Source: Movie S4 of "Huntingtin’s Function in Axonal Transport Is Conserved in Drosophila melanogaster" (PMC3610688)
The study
The authors ask whether fly huntingtin (DmHTT), the counterpart of the human Huntington's disease protein, has a role in fast axonal transport, using biochemistry, cultured rat neurons and living fly larvae.

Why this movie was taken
It is the huntingtin-knockout (DmHTT-KO) recording, to be compared with a matching movie of control larvae. Third-instar larvae carry ok6-Gal4 and UAS-Syt-GFP, so motoneurons express synaptotagmin-GFP, a marker of synaptic vesicles. Whole larvae were gently compressed between two coverslips and filmed by fast confocal videomicroscopy. Top: the GFP signal in motoneuron axons, shown in grey. Bottom: the vesicles the authors tracked, drawn as dots: green for anterograde (away from the cell body), red for retrograde (towards it), blue for stationary. The printed clock runs from 0 to 89 s over 301 frames, about 0.3 s apart (the methods give 200 ms). Scale bar 5 µm.

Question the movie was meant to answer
How do synaptotagmin-GFP vesicles behave in motoneuron axons of larvae lacking huntingtin, in which directions and how fast?

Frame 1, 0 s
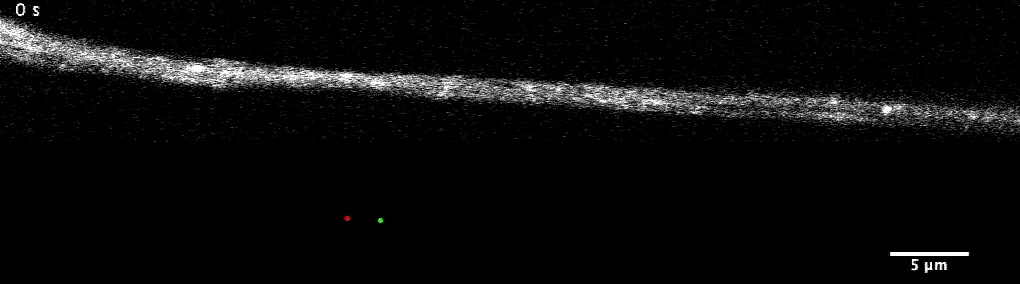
Motoneurons in this living larva make synaptic vesicle proteins in cell bodies in the central nervous system and must ship them along axons to distant muscle synapses. In fly axons the microtubules point mostly plus-end outward, so kinesins, chiefly the kinesin-3 Unc-104 for synaptic vesicle precursors, drive anterograde transport, and dynein with dynactin drives the return. In mammalian neurons huntingtin acts as a scaffold linking vesicles to both motor systems, partly through HAP1. These larvae lack the fly counterpart, so the recording asks whether vesicles still move both ways, and how fast, without that scaffold.

At the start, synaptotagmin-GFP fills a continuous stretch of about 65 µm, so the protein has reached this part of the axon without huntingtin. The strip is roughly 2 µm across, and could be one axon or a few lying together. Most of the signal is a dense haze, probably many unresolved vesicles plus membrane-bound synaptotagmin, with a few brighter puncta that may be large or clustered carriers. The authors follow just two vesicles here, one classed as retrograde and one as anterograde, about 2 µm apart. Those labels come from their tracking of later frames; a single frame shows neither motion nor speed.

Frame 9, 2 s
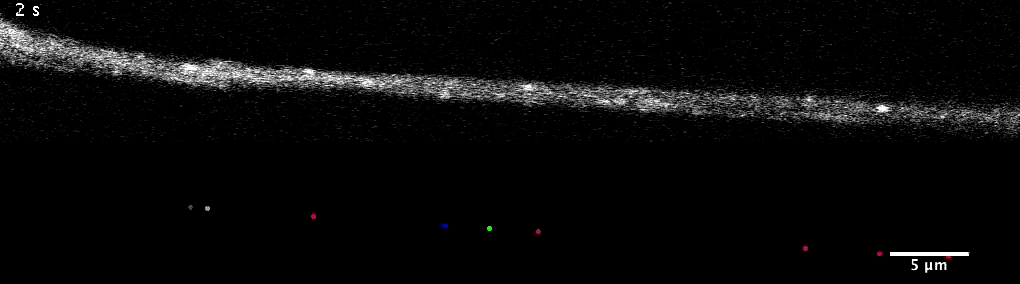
Motors are hauling vesicles both ways through this axon without huntingtin, so neither direction strictly requires it. The anterograde vesicle tracked from the start covers about 7 µm by the clock, nearly 3 µm/s, and passes a stationary vesicle without an evident pause. A second anterograde vesicle, tracked from the start of its run nearer the cell body, moves about as fast. Such speed and persistence suit kinesin-3, probably Unc-104.

The retrograde vesicle tracked alongside travels only about 2 µm, roughly 0.9 µm/s, and three more labelled retrograde run at 0.6-0.8 µm/s, probably pulled by dynein. The brightest punctum creeps just 0.3 µm, so it may be paused or weakly engaged. A retrograde label beginning at the same place moves faster than that punctum, so it may mark a dimmer vesicle hidden in its glare.

Stalled and moving cargo therefore share this stretch, perhaps on separate microtubules or in neighbouring axons. The extra tracks reflect what the authors followed, not rising traffic. Whether these speeds are normal needs the control movie; the 200 ms interval would make them 1.5 times higher.

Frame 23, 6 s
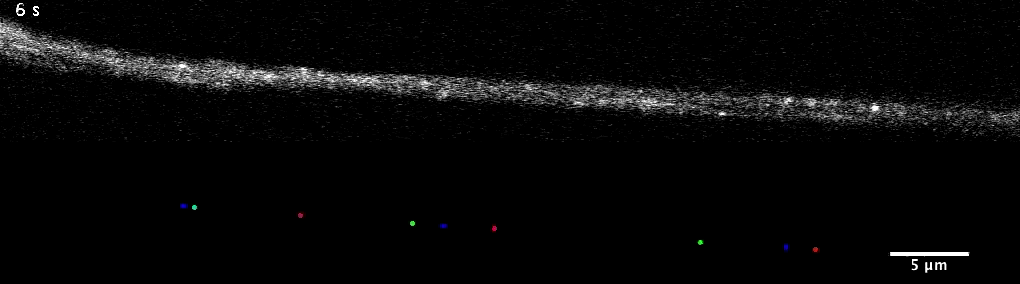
Two modes of transport are separating in this huntingtin-null axon: smooth anterograde runs and slower, stop-and-go retrograde movement. The two anterograde vesicles already under way each cover a further 13 µm at a steady 3.1-3.2 µm/s, one slipping past a stationary vesicle and the other past a retrograde one without slowing. Stalled cargo therefore doesn't block them, consistent with parallel microtubules or separate axons. A third, newly tracked vesicle runs outward at roughly 2.4 µm/s. Such long runs suggest that the kinesin, probably Unc-104, stays engaged without huntingtin.

Two retrograde vesicles advance steadily at about 0.7 and 1 µm/s. The faster of them pulls out of the brightest punctum's glare and ends about 4 µm nearer the cell body, while that punctum barely moves. Another stops after roughly 1 µm and stays put. A fourth halts for about 3 s, then shifts half a micrometre toward the cell body. Dynein may be losing and regaining its grip, or tethers may hold these cargoes.

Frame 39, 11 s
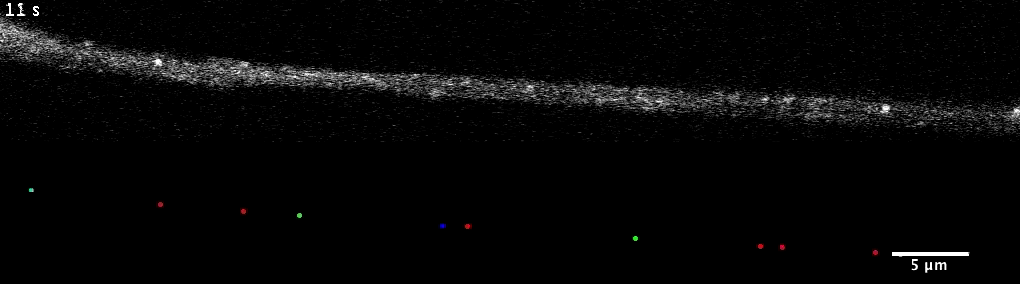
Parked cargo can restart without huntingtin: a bright vesicle that had stayed still begins moving toward the cell body at about 8 s, jumps about 1 µm within a second, then creeps on, covering about 1.6 µm by 11 s. It had therefore paused rather than being permanently trapped; dynein probably engaged, or a tether let go. A second parked vesicle is reclassified as retrograde but moves only about 0.3 µm, so its release is less certain, and a third stays put.

Two retrograde vesicles advance at about 0.7-0.8 µm/s, one of them passing a parked vesicle and slowing afterwards from about 0.9 to 0.6 µm/s, while another nearly stops after 1.5 µm.

Anterograde transport is less uniform than my last note suggested. One vesicle travels another 14 µm at about 3 µm/s and a second about 12 µm at 2.6 µm/s. The third drops from about 2.4 to 1 µm/s at around 8 s and keeps going, slowing just before it crosses a retrograde vesicle. Crowding, an obstacle, fewer engaged kinesins or opposing dynein could explain this.

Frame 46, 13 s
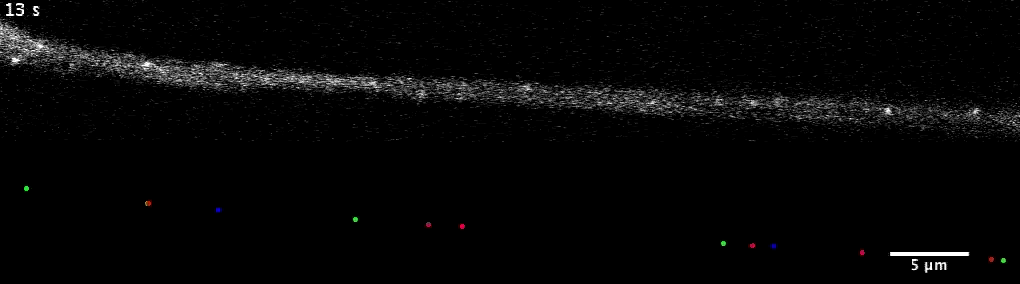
Outward traffic stays brisk without huntingtin, and the slowed anterograde vesicle recovers, going from about 1 to 2 µm/s at around 12 s. Its slowdown was therefore temporary, as expected if it cleared an obstacle, re-engaged kinesins or shed dynein drag. Three other tracked vesicles run outward at roughly 2.7-3.6 µm/s, one crossing a retrograde vesicle without pausing. Two bright puncta also enter from the cell-body side almost together, at about 3 µm/s along opposite edges of the strip, supporting separate microtubules or axons.

Retrograde movement remains slower and more varied. The vesicle parked through 11 s restarts toward the cell body at about 0.5 µm/s, a second clear release. Most others creep or advance at 0.2-0.8 µm/s, and two are now classed stationary, one after moving steadily until this moment. A bright punctum coming from the synaptic side reaches about 1.3 µm/s, so dynein, the likely motor, can pull faster here than most tracks suggest.

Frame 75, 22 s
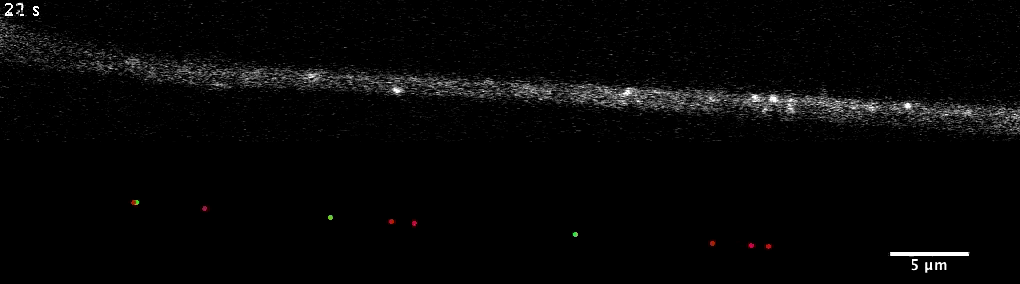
Kinesin-driven runs persist over long distances without huntingtin, but each vesicle sets its own pace. One anterograde vesicle covers about 27 µm at roughly 3 µm/s, easing from about 3.5 to 2.4 µm/s and passing two parked vesicles; another makes about 18 µm at a similar speed. The vesicle that recovered earlier holds about 2 µm/s. A fourth gradually slows from about 3.7 to 1.2 µm/s; its visible punctum nearly stops at about 21 s, slightly behind its advancing track, perhaps through fewer engaged kinesins, dynein drag or a local obstacle.

Retrograde cargo keeps alternating between creeping, parking and restarting. One vesicle advances steadily at about 0.8 µm/s and another creeps at 0.35 µm/s, while three others move inward, then park by 16-18 s. Two of those restart near 21 s, as does a vesicle parked since 13 s, at about 0.5-1.1 µm/s, consistent with dynein re-engaging or tethers releasing.

These restarts nearly coincide with a probable focus shift at 22 s, which dims the axon nearer the cell body and brightens other puncta, so neither their synchrony nor the brightening need be biological.

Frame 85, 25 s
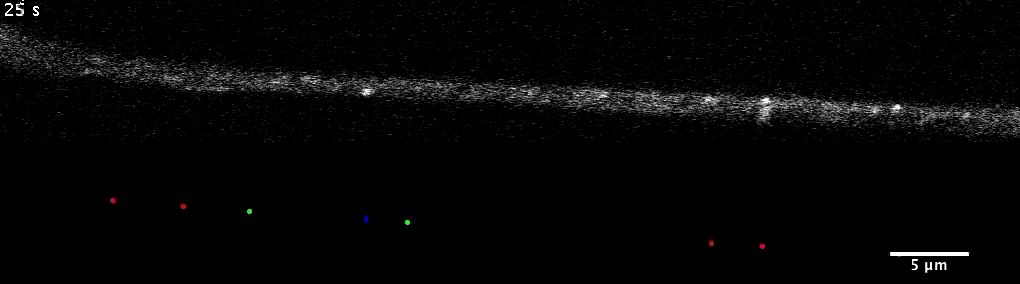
Opposing traffic shares this huntingtin-null axon without visible lasting blockage, and two anterograde vesicles run outward at a steady 2.4 µm/s. The vesicle that had slowed shows no secure recovery: its punctum stays parked, while its track runs ahead at about 1.3 and then 2.2 µm/s with no clear vesicle beneath it. That track may follow fainter cargo, so the slowed vesicle's kinesins may still be disengaged, opposed by dynein or held at an obstacle.

A bright retrograde vesicle moves nearly 2 µm, then parks near 24 s, about when that track passes it; since the passing vesicle cannot be seen clearly, interference cannot be told from coincidence. Other retrograde vesicles keep moving at about 0.4-1.2 µm/s, so the inward movement seen around the focus shift was at least partly real. One slows to a near stop at about 24 s, after more than 2 µm.

Toward the synaptic side, dim puncta draw level with a barely creeping bright one and linger there, perhaps at a shared pause site. Drift could explain the slowest shifts.

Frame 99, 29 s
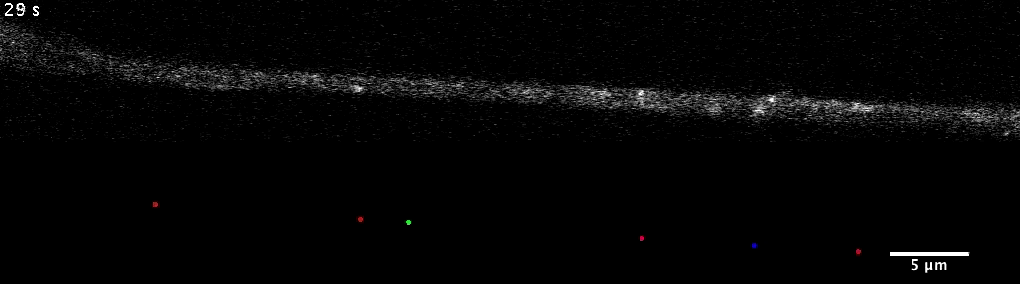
Parked cargo regains retrograde movement again without huntingtin, and now with nothing resembling the earlier focus shift. A bright punctum on the synaptic side holds still until about 27 s, then runs inward roughly 2 µm at about 1.2 µm/s, consistent with dynein engaging or a tether releasing. The bright vesicle that parked at the 24 s crossing creeps inward by about half a micrometre near 28 s, just as a second anterograde vesicle passes it. Opposing traffic therefore need not halt it, which weakens the interference idea.

That passing vesicle holds about 2.4 µm/s throughout, and another runs outward at 2.2 µm/s until its track ends. Retrograde pace varies within a single run: one vesicle speeds up from 1 to about 1.6 µm/s, then falls below 0.6, while two others creep steadily at about 0.5 µm/s.

Two adjoining bright carriers separate by about 0.7 µm in opposite directions, so drift alone cannot explain their slow shifts.

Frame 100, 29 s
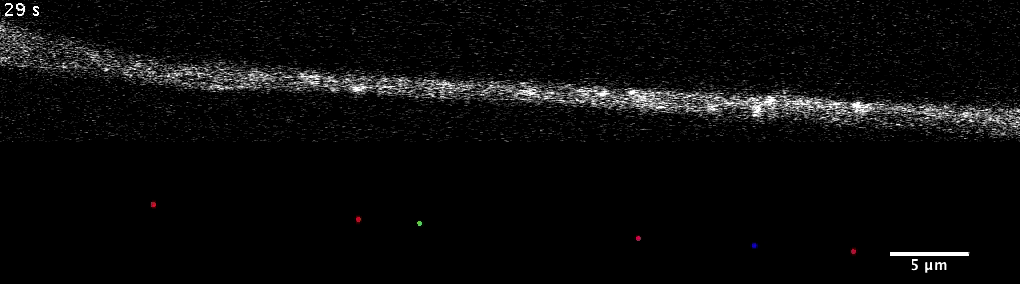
Little changes in about 0.3 s, roughly one frame, and the motor-driven traffic simply continues. The anterograde vesicle moves another 0.7 µm or so toward the synapse, still near 2.4 µm/s, so its kinesin drive, probably Unc-104, shows no interruption after passing the bright retrograde vesicle.

Retrograde vesicles advance by only about 0.1-0.3 µm. The two nearer the synapse make the larger steps, while the two nearer the cell body barely shift. Steps this small are close to tracking error, so they fit continued slow dynein-driven movement but can't show a change of pace. The stationary vesicle stays put while its neighbours move, which argues against drift of the whole axon.

The synaptotagmin-GFP haze brightens along the entire axon at once, as does the background outside it. Vesicle delivery could not do that so quickly, so this is an imaging or display change rather than accumulating cargo.

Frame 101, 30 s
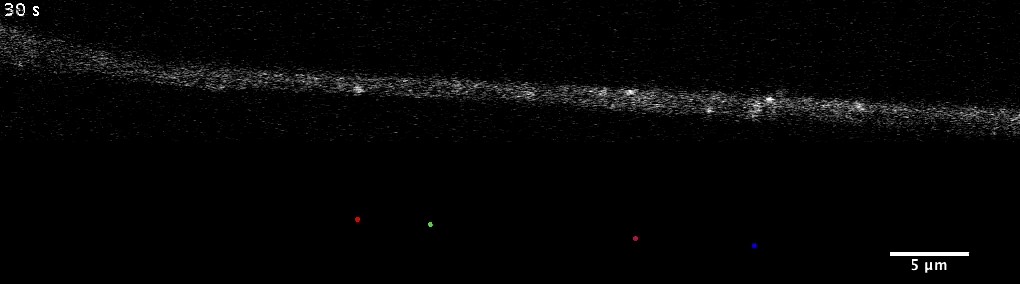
Traffic through the huntingtin-null axon continues essentially unchanged over about one more frame. The tracked anterograde vesicle moves a further 0.7 µm or so toward the synapse, still near 2.4 µm/s, so its kinesin, probably Unc-104, stays engaged. One retrograde vesicle advances about 0.2 µm toward the cell body, as expected for slow dynein-driven movement, while the bright one that anterograde cargo recently passed barely shifts. The stationary vesicle and its bright neighbour both hold position, so they are parked or tethered over this interval.

Two retrograde tracks end here, but the carrier nearer the synapse is still visible close to its last position, so its track ending does not mean the vesicle stopped for good or left the axon. The synaptotagmin-GFP haze and the background fall back together, which supports the imaging or display explanation for the previous brightening. The dimming of one carrier in the parked pair is therefore not evidence of lost cargo.

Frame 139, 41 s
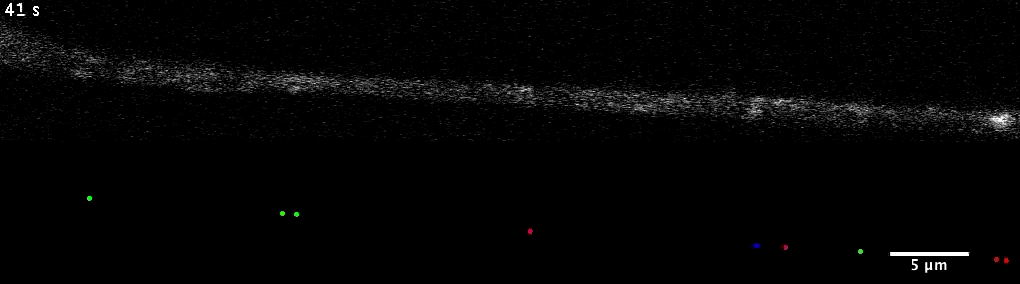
One carrier appears to reverse direction without huntingtin, so it probably has both dynein and kinesin aboard. Two bright carriers enter from the synaptic side and travel inward close together at about 1.6 µm/s. Near 35 s one parks for some 3 s; a vesicle then leaves that spot outward at 2 µm/s for about 4.5 µm, with nothing left behind. Purified dynein and kinesin-3 alone make vesicles pause and reverse (PMC10662051), so such switching need not require huntingtin. The other carrier keeps about 1.5 µm/s for roughly 12 µm, then slows near the parked vesicle. A large bright mass follows from the synaptic side, tracked as two retrograde vesicles at just 0.3-0.4 µm/s, perhaps clustered carriers or a bulky organelle.

Kinesin-driven transport is durable but uneven. One anterograde vesicle covers about 27 µm since 30 s, easing from about 2.5 to 2.2 µm/s while passing two retrograde vesicles and the parked one. Two newly tracked vesicles nearer the cell body creep outward at only 0.8-1 µm/s, so the earlier split between fast anterograde and slow retrograde cargo isn't strict; they may have fewer engaged kinesins or opposing dynein.

Another retrograde vesicle runs at about 1 µm/s, keeps moving after a crossing near 33 s, parks for about 3.5 s, then restarts at about 0.8 µm/s.

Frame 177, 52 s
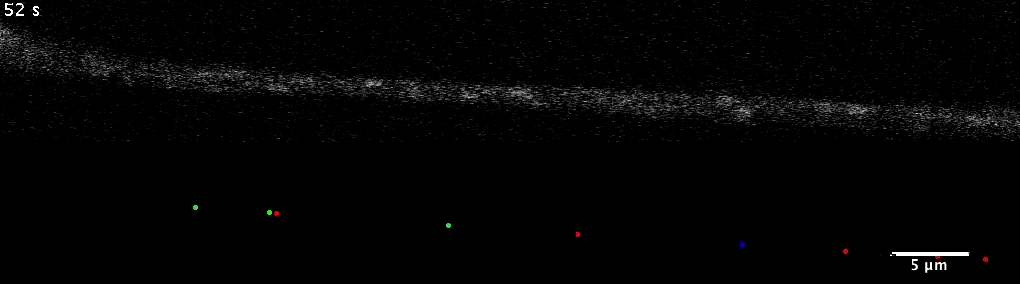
Clustered cargo can come apart and leave piecemeal without huntingtin, so each carrier seems to have its own motor engagement. The bright mass near the synaptic side resolves into at least three retrograde carriers, favouring a cluster over one bulky organelle. One speeds up from about 0.5 to 1 µm/s, another follows at 0.7-0.8 µm/s along the axon's edge, and a third parks from about 45 to 50 s before restarting. The carrier that had slowed beside the parked vesicle passes it and reaches about 1.9 µm/s; its punctum then pauses for about 2.5 s before resuming at 1.2 µm/s, although its track runs on without that pause.

A bright anterograde vesicle enters at about 3.3 µm/s, overtakes one holding 1 µm/s near 47 s, then falls to about 2.3 µm/s. A fainter one pulls ahead of it at roughly 3.6 µm/s, and the track appears to pass from the first to the second. Sharing a direction therefore doesn't force a shared pace, perhaps because motor type or number differs.

Farther along, a retrograde vesicle nearly stops, then its punctum turns outward at about 44 s and moves 2 µm at 0.7 µm/s, a second likely switch between dynein and kinesin. It meets an inward punctum near 47 s, so the track's return to retrograde there could be an exchange of vesicles. Another outward turn follows near 50 s.

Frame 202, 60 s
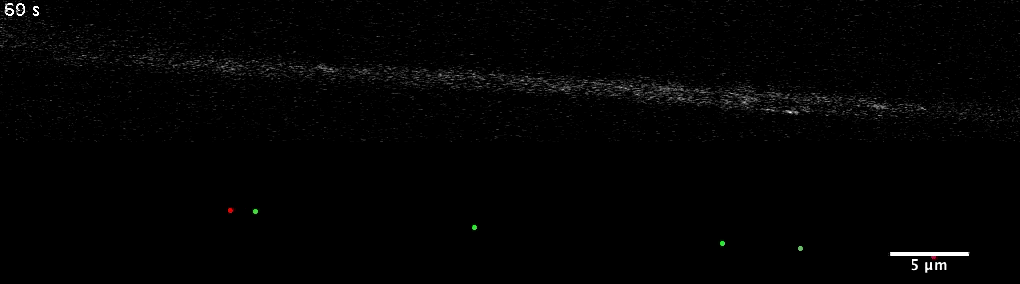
Cargo parked for many seconds can still be mobilised without huntingtin. The long-stationary vesicle starts toward the cell body at about 55 s and creeps inward roughly 1.4 µm at 0.3-0.4 µm/s, consistent with a loosened tether or weakly engaged dynein. It restarts before the nearest anterograde track arrives, so that passage did not trigger it. After the crossing near 58 s the vesicle is classed anterograde, shifting about 0.3 µm outward. Kinesin may have taken over, but the axon is moving sideways and out of focus by 60 s, so this reversal is insecure.

Kinesin-driven cargo can stall and recover. The brightest outward vesicle, which no track follows here, slows from about 2.5 to 0.7 µm/s for about a second near 54-55 s, just before it meets an inward punctum, then regains about 2.7 µm/s. It may have passed an obstacle, shed dynein drag or re-engaged kinesins.

Three tracks run outward steadily at about 2.4, 2.5 and 3 µm/s, the fastest for some 22 µm, though its vesicle is hard to see. A fourth vesicle speeds up from 1.2 to about 1.8 µm/s before its track ends. Near the cell body, one retrograde vesicle keeps about 0.4 µm/s while several anterograde tracks pass it, further weakening the idea that opposing traffic halts cargo.

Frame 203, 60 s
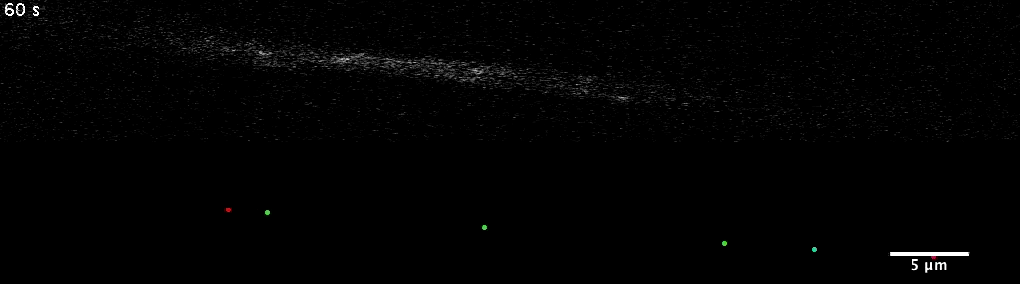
The larva itself has moved, so this interval shows tissue motion more than transport. Within about one frame the axon shifts sideways by roughly 0.5-1 µm, more toward the cell body, and its synaptic side fades almost to background. Vesicles could not empty some 20 µm of axon in 0.3 s, even at 3 µm/s, so that stretch has most likely tilted out of the focal plane. A body-wall muscle contraction in the compressed but living animal is a probable cause.

The tracks continue as before: three anterograde vesicles advance about 0.7-0.8 µm, while the retrograde one near the cell body and the formerly stationary one shift only about 0.1 µm. The two tracks nearest the synapse among these lie where the synaptotagmin-GFP signal is now too faint to show a vesicle, so they cannot be verified here. That leaves the formerly stationary vesicle's switch to outward movement still unproven.

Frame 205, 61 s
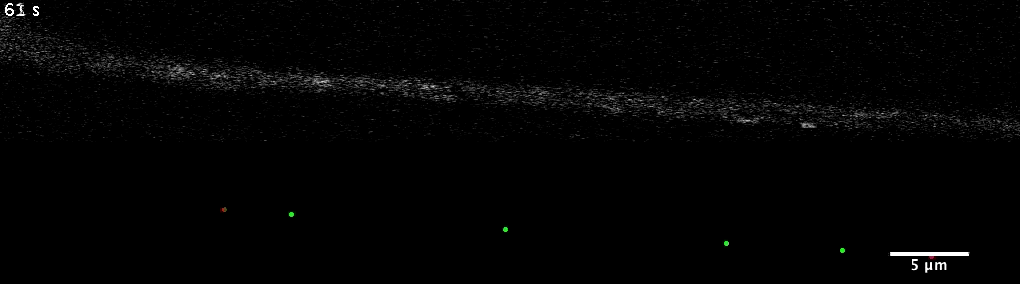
The axon springs back into view, so the loss of signal at 60 s came from the larva moving, not from vesicles leaving. Within about one frame the axon shifts back sideways by roughly 1.3 µm, then barely moves over the next. Synaptotagmin-GFP reappears toward the synapse within about 0.6 s, too fast for vesicles to refill some 20 µm. A brief body-wall muscle twitch and relaxation remains the likely cause.

Three anterograde tracks advance about 1.3-1.8 µm, or 2.2-3 µm/s, as though kinesin stayed engaged through the movement. Yet they run smoothly while the axon jumps, and their positions don't clearly match the visible puncta, so the authors may have corrected for motion or bridged these frames. The retrograde vesicle near the cell body creeps about 0.25 µm. The formerly stationary vesicle is placed only 0.1 µm farther out; two bright puncta have reappeared nearby, but neither lines up with it, so its reversal remains unproven.

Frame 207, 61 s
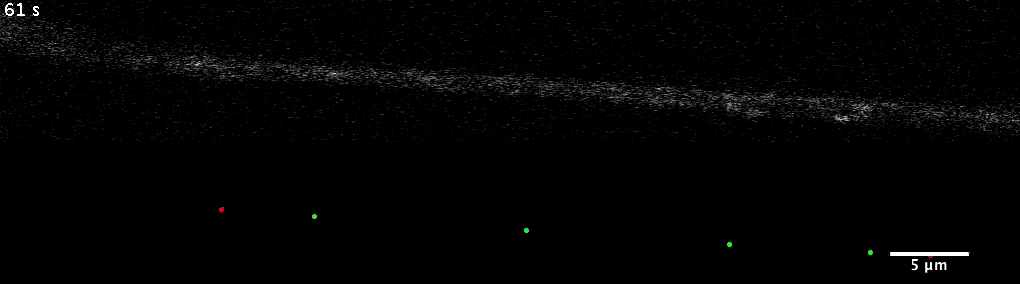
Kinesin-driven transport is visible in the axon itself again, not only in the tracks. On the synaptic side, a bright vesicle at the axon's edge moves outward about 2 µm in 0.6 s, while a punctum just ahead shifts only a few tenths of a micrometre. Relative to that neighbour it runs at nearly 3 µm/s, so tissue motion alone cannot explain it. The fastest track advances at the same rate but about 2 µm ahead, so it may follow this vesicle with a registration offset.

The larva is still unsettled: the axon jumps sideways again by roughly 0.5-0.7 µm in the second frame, and bright patches nearer the cell body also slip outward. Two other anterograde tracks hold about 2.3-2.4 µm/s, while the retrograde one near the cell body creeps 0.2 µm.

A punctum now lies level with the formerly stationary vesicle's track, supporting its position. Its 0.2 µm outward shift is smaller than the tissue movement, so a reversal remains unproven.

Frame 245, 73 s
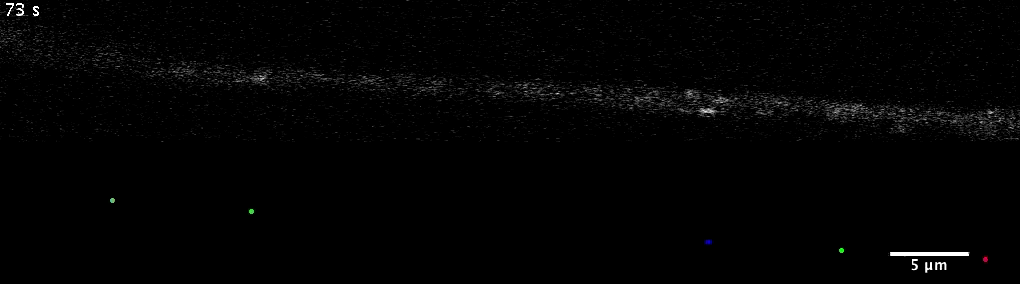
Outward and inward transport both outlast the tissue movement, so the twitch caused no lasting transport failure in this huntingtin-null axon. One anterograde vesicle covers about 33 µm at a mean of 2.9 µm/s, rising from roughly 2.5 to 3.2 µm/s and passing a bright, nearly stationary vesicle around 70 s without slowing. The bright vesicle at the axon's edge lines up with the fastest track by 65 s, supporting the registration offset. Nearer the cell body, a newly tracked vesicle runs outward at about 2.4 µm/s, matched lately by a visible punctum, while another manages only 1.4 µm/s.

Inward, a visible but untracked vesicle nearer the cell body runs about 5 µm at 0.95 µm/s from 62 to 67 s, probably on dynein. The formerly stationary vesicle's track is again retrograde: it creeps inward about 1.7 µm at 0.2-0.3 µm/s, then parks from 69 s. Its earlier outward shift was therefore at most brief, and more likely tissue motion. The track now follows a much brighter punctum beside a dim one; refocusing, a carrier joining it or a swapped identity could explain this.

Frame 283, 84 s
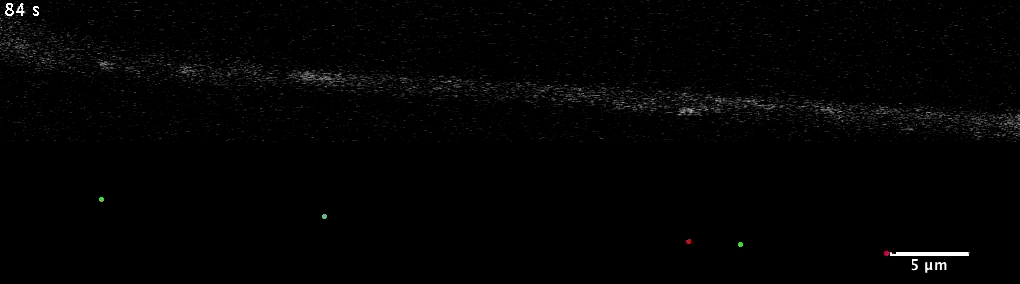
Without huntingtin, inward transport can also be smooth and sustained, not just stop-and-go. Two retrograde vesicles hold about 1.2 µm/s, one for roughly 7 µm and the other for 11 µm, its punctum still visible between two stretches of its track; dynein probably stays engaged throughout.

The bright vesicle parked since 69 s restarts inward between 78 and 80 s at about 0.3 µm/s. It moves off before the nearest anterograde vesicle reaches it, so that passage was not the trigger, and it keeps creeping as the other passes at 82-84 s.

That anterograde vesicle covers about 31 µm at a steady 2.7 µm/s, suggesting continuous kinesin drive. The slower one behind it holds 1.4 µm/s, then drops to about 0.3 after 82 s, where its track meets a bright, barely moving patch. Crowding, lost kinesin engagement or a track shifting onto parked cargo could explain this. Another vesicle enters from the cell-body side at about 2.3 µm/s, so outward supply continues.

